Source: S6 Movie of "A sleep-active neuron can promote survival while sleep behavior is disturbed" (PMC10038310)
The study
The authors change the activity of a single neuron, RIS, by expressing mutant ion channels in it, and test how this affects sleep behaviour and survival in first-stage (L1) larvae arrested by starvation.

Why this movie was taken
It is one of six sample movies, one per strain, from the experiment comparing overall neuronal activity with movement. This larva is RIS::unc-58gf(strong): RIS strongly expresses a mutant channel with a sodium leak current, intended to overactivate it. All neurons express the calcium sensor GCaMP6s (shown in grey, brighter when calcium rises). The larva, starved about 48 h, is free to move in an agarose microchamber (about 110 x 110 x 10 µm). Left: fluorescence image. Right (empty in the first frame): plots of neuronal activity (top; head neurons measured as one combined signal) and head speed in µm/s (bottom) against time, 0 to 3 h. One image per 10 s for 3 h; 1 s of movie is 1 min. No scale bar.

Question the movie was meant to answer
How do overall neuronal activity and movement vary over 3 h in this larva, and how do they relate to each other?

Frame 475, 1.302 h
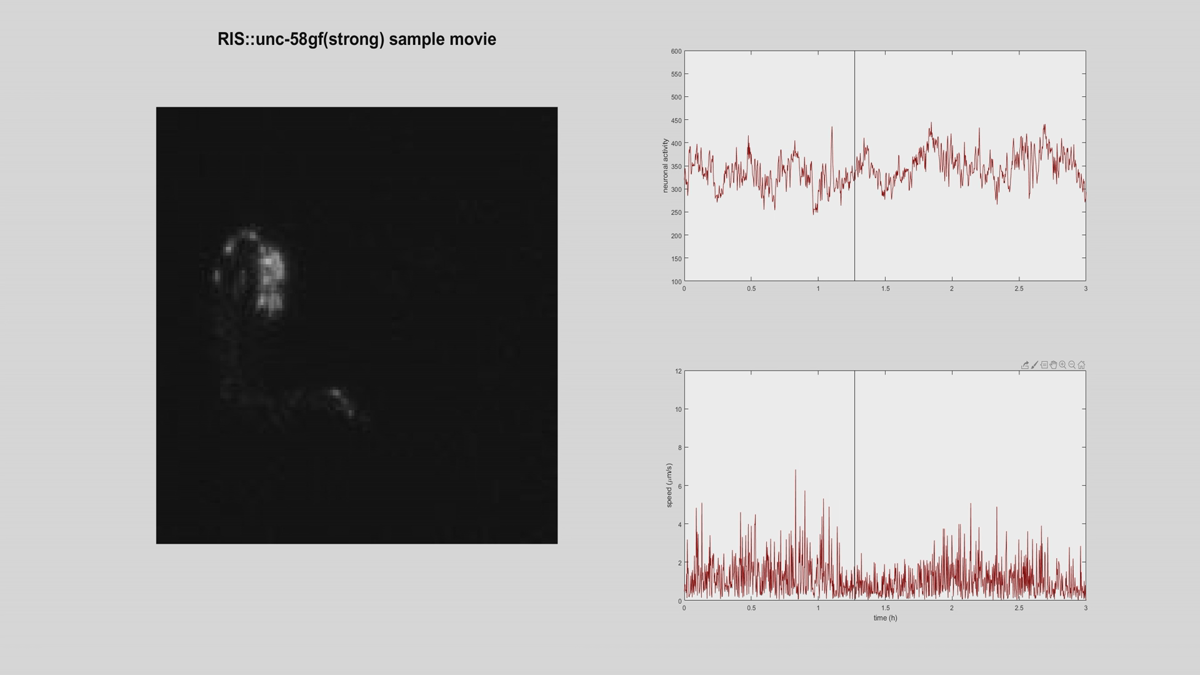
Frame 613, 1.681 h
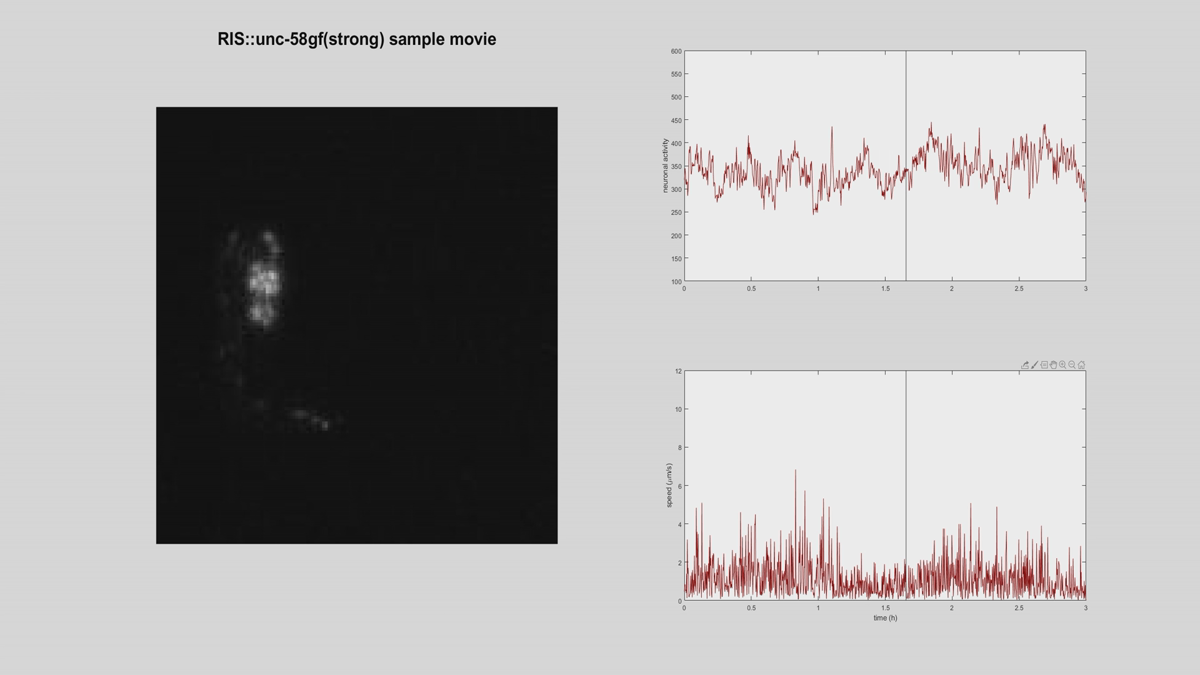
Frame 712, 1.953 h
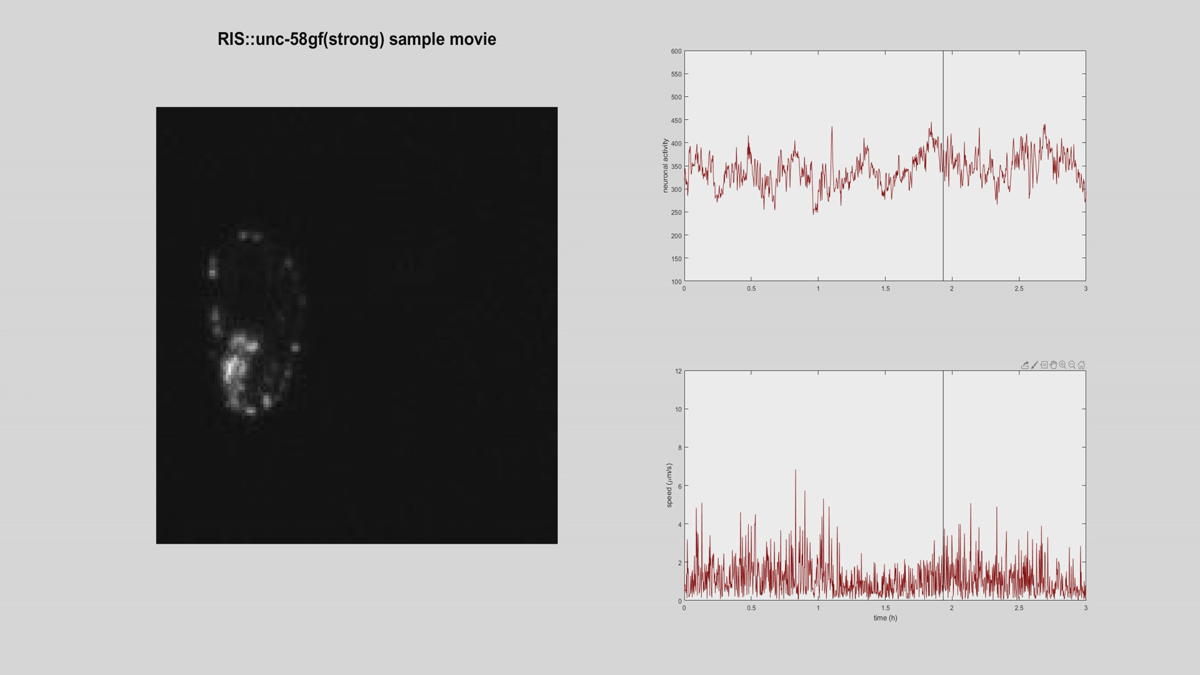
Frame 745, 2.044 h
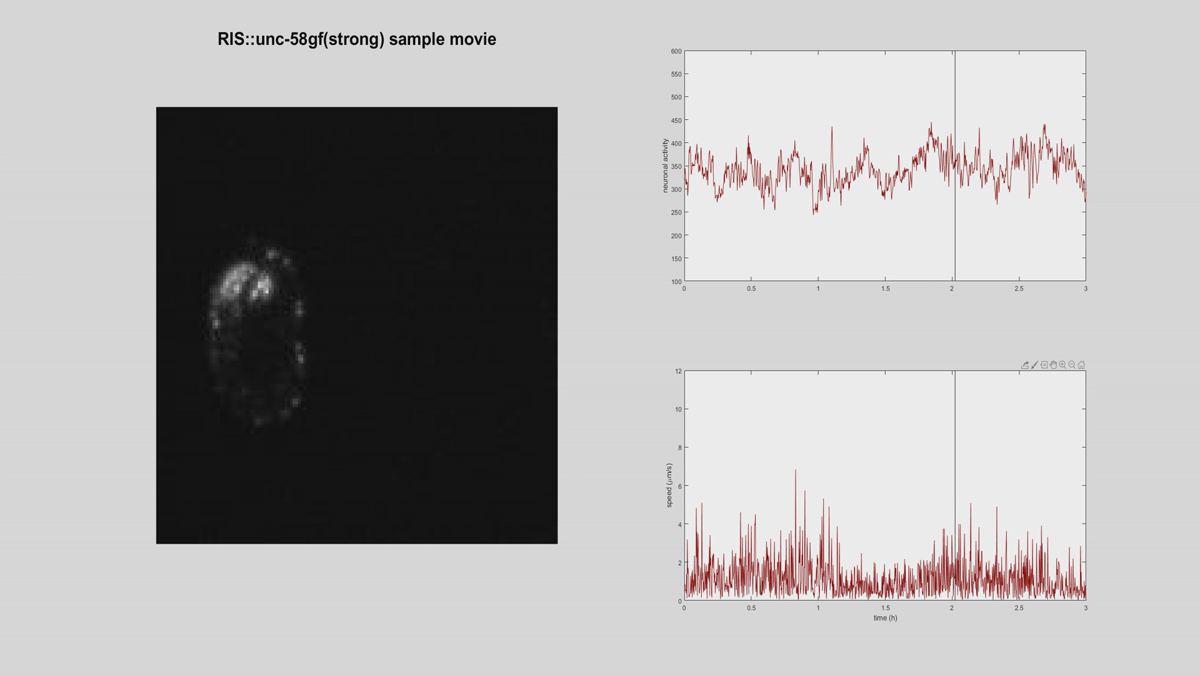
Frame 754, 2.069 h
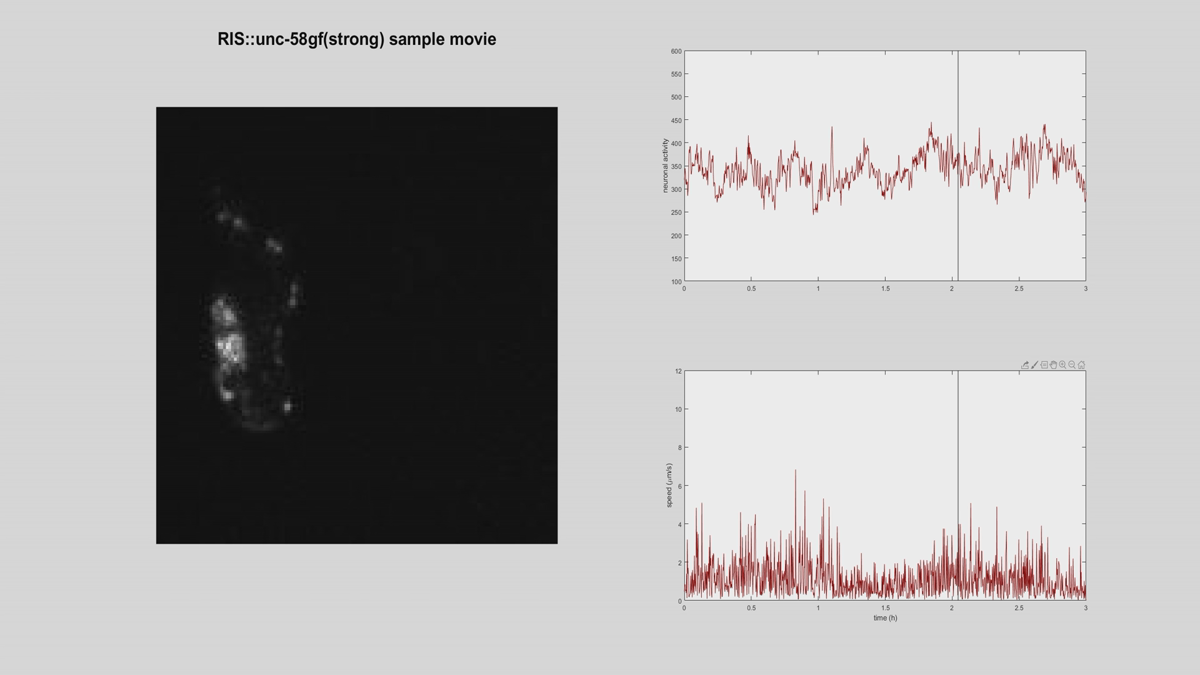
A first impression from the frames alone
A single tail neuron stays bright for minutes while head calcium falls, then brightens again. Seen: one tail cell becomes much brighter than its neighbours (close-ups labelled 1.456 and 1.541 h), is dim by 1.626 h, and a cell in a similar place is bright again at 1.714 h. In my notes it was about threefold up from about 1.42 to 1.55 h with a partial dip, through both advances and retreats, while the head sum fell toward about 280. Established: the defecation motor neuron DVB fires brief spikes, which fits this poorly. Inference: a tail sensory or interneuron may have a sustained state of its own, out of step with the head, perhaps tied to the slow state or to tail contact with the chamber wall. Cell identity and sameness of the two episodes are unproven.

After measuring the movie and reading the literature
One tail nerve cell brightens for several minutes
In one starved young worm, a tail nerve cell became about three times brighter for roughly eight minutes while the cell behind it did not; a similar event was measured in one of five other movies, and the same paper plots such slow activity for a known tail touch neuron.

Two tests that would decide this cannot be run here: there is no red reference to rule out focus, and no map to name the cell. What can be seen is a tail cell that brightens for minutes, in one clear episode and one shorter one, in one worm.

The cell is the front one of a short chain in the tail. At about 1.42 h it rose 2.4-fold in one 20-second sample while the cell behind hardly changed. It stayed near 3.3 times its dim level for 7.7 minutes, with a dip, and faded over about three minutes. Five minutes after that fade ended it rose again, 2.3-fold. The first reader's size and timing hold.

Several measurements complicate the picture. The cell is also up about twofold shortly before the first episode and remains raised after the second, so the states are not sharply separate. It is brighter when the tail is extended (rho 0.51), and the tail moved more during the first episode. Yet in four of four position bins, two of them thin, it was 2.4 to 3.0 times brighter inside the episodes. Position modulates the signal but does not create it. A second cell in front doubled in the first episode and not in the second.

Roll or tilt stays at about 15%: the cell behind dims to 0.7 and anticorrelates with the bright one. The abrupt step argues against it as the main cause.

Independence from the head is not established. The head fell in one of two episodes, and was nearly as low in a dim period. In the weak unc-58gf movie, one tail spot, probably another cell, jumped about fourfold and decayed over four minutes beside a flat neighbour, while the head declined too. That is one of five other movies; the other four were viewed but not tracked, and wild type showed only single-sample flashes in the frames viewed.

The paper sums only head neurons in this movie, so this cell is not reported. Fig 7C, however, plots the tail touch neuron PLM in the same genotype, with a red reference, rising and decaying over minutes. That makes the timescale ordinary. The sensor is nuclear GCaMP6s, which I infer lengthens the signal.

My reading, about 75% likely, is ordinary wake-time activity of a sensory or locomotor tail neuron; its name and its drive are untested.

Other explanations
1. FOCUS, TILT OR ROLL. For: single plane, no red reference, P at 0.70-0.76, B-P rho -0.41, slight head dimming in episode 1. Against: 2.4-fold step in one sample with P nearly unchanged; excess in every tail-position bin; flux, not only peak, rises; the S5 event decays beside a flat neighbour. About 15% as main cause.
2. BRIGHTNESS FOLLOWS TAIL POSITION ALONE. For: rho 0.51 and 0.67. Against: 2.4-3.0-fold excess at matched position. Rejected as sole cause; kept as a modulator.
3. PLM OR OTHER TOUCH NEURON, WALL CONTACT. For: Fig 7C timescale; brighter with tail extended; more tail movement in episode 1. Against: front position; tail tip and wall invisible, so contact is untested. About 18%.
4. REVERSAL-LINKED DA8/DA9. For: front position, link with backward displacement (rho 0.65), cell A ahead in episode 1. Against: up after forward displacement too; A not up in episode 2; published DA9 cycle about 50 s after ablation, low in intact immobilized worms. About 22%.
5. DVB DEFECATION SPIKES. Brief spikes fit poorly (established knowledge). Under 3%.
6. SUSTAINED STATE OUT OF STEP WITH HEAD. For: B-head rho -0.30. Against: head falls in only 1 of 2 episodes and is as low in a dim period; in S5 head and tail cell decline together. About 8%.

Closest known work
Nearest: PMC10038310 (source, opened in passages with figures): PLM in the same genotype, stage and starvation rises and decays over minutes. Same: tail neuron, timescale, chamber. Differs: known cell, sensor with red reference, no same-worm comparison with the head. Left as new: only that a cell at the front of the tail cluster, unidentified, does something similar in one pan-neuronal movie, graded with tail extension.
PMC13518797 (opened in passages): touch neurons in moving worms show calcium rises with self-contact and some uncorrelated with behaviour; no soma transients when immobilized. No minutes-long plateau in the passages read.
PMC5780044 (opened in passages): DA9 oscillates at about 50 s after premotor and B neuron ablation. Far shorter period.
PMC4495980 (abstract only): ALM, PLM and DVA promote arousal in npr-1 mutants.

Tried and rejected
First tracker often took the middle cell for B; replaced by a second, checked on a montage, which still errs in a few frames. B/P plots are spoiled where P is lost or the head enters the box, so frames 401-437 were not used. Sole-posture explanation rejected by matched position. In S5, title frames and 800-815 discarded. Scale and wall distance could not be fixed because the tail tip is dark, so the contact test was not run. S1-S4 were not tracked because the worms coil and cross. A shift null was not run for the within-episode correlations. Searches found no direct match for sustained DVA or tail whole-brain activity. All 40 calls are used, so missing tests cannot be added.

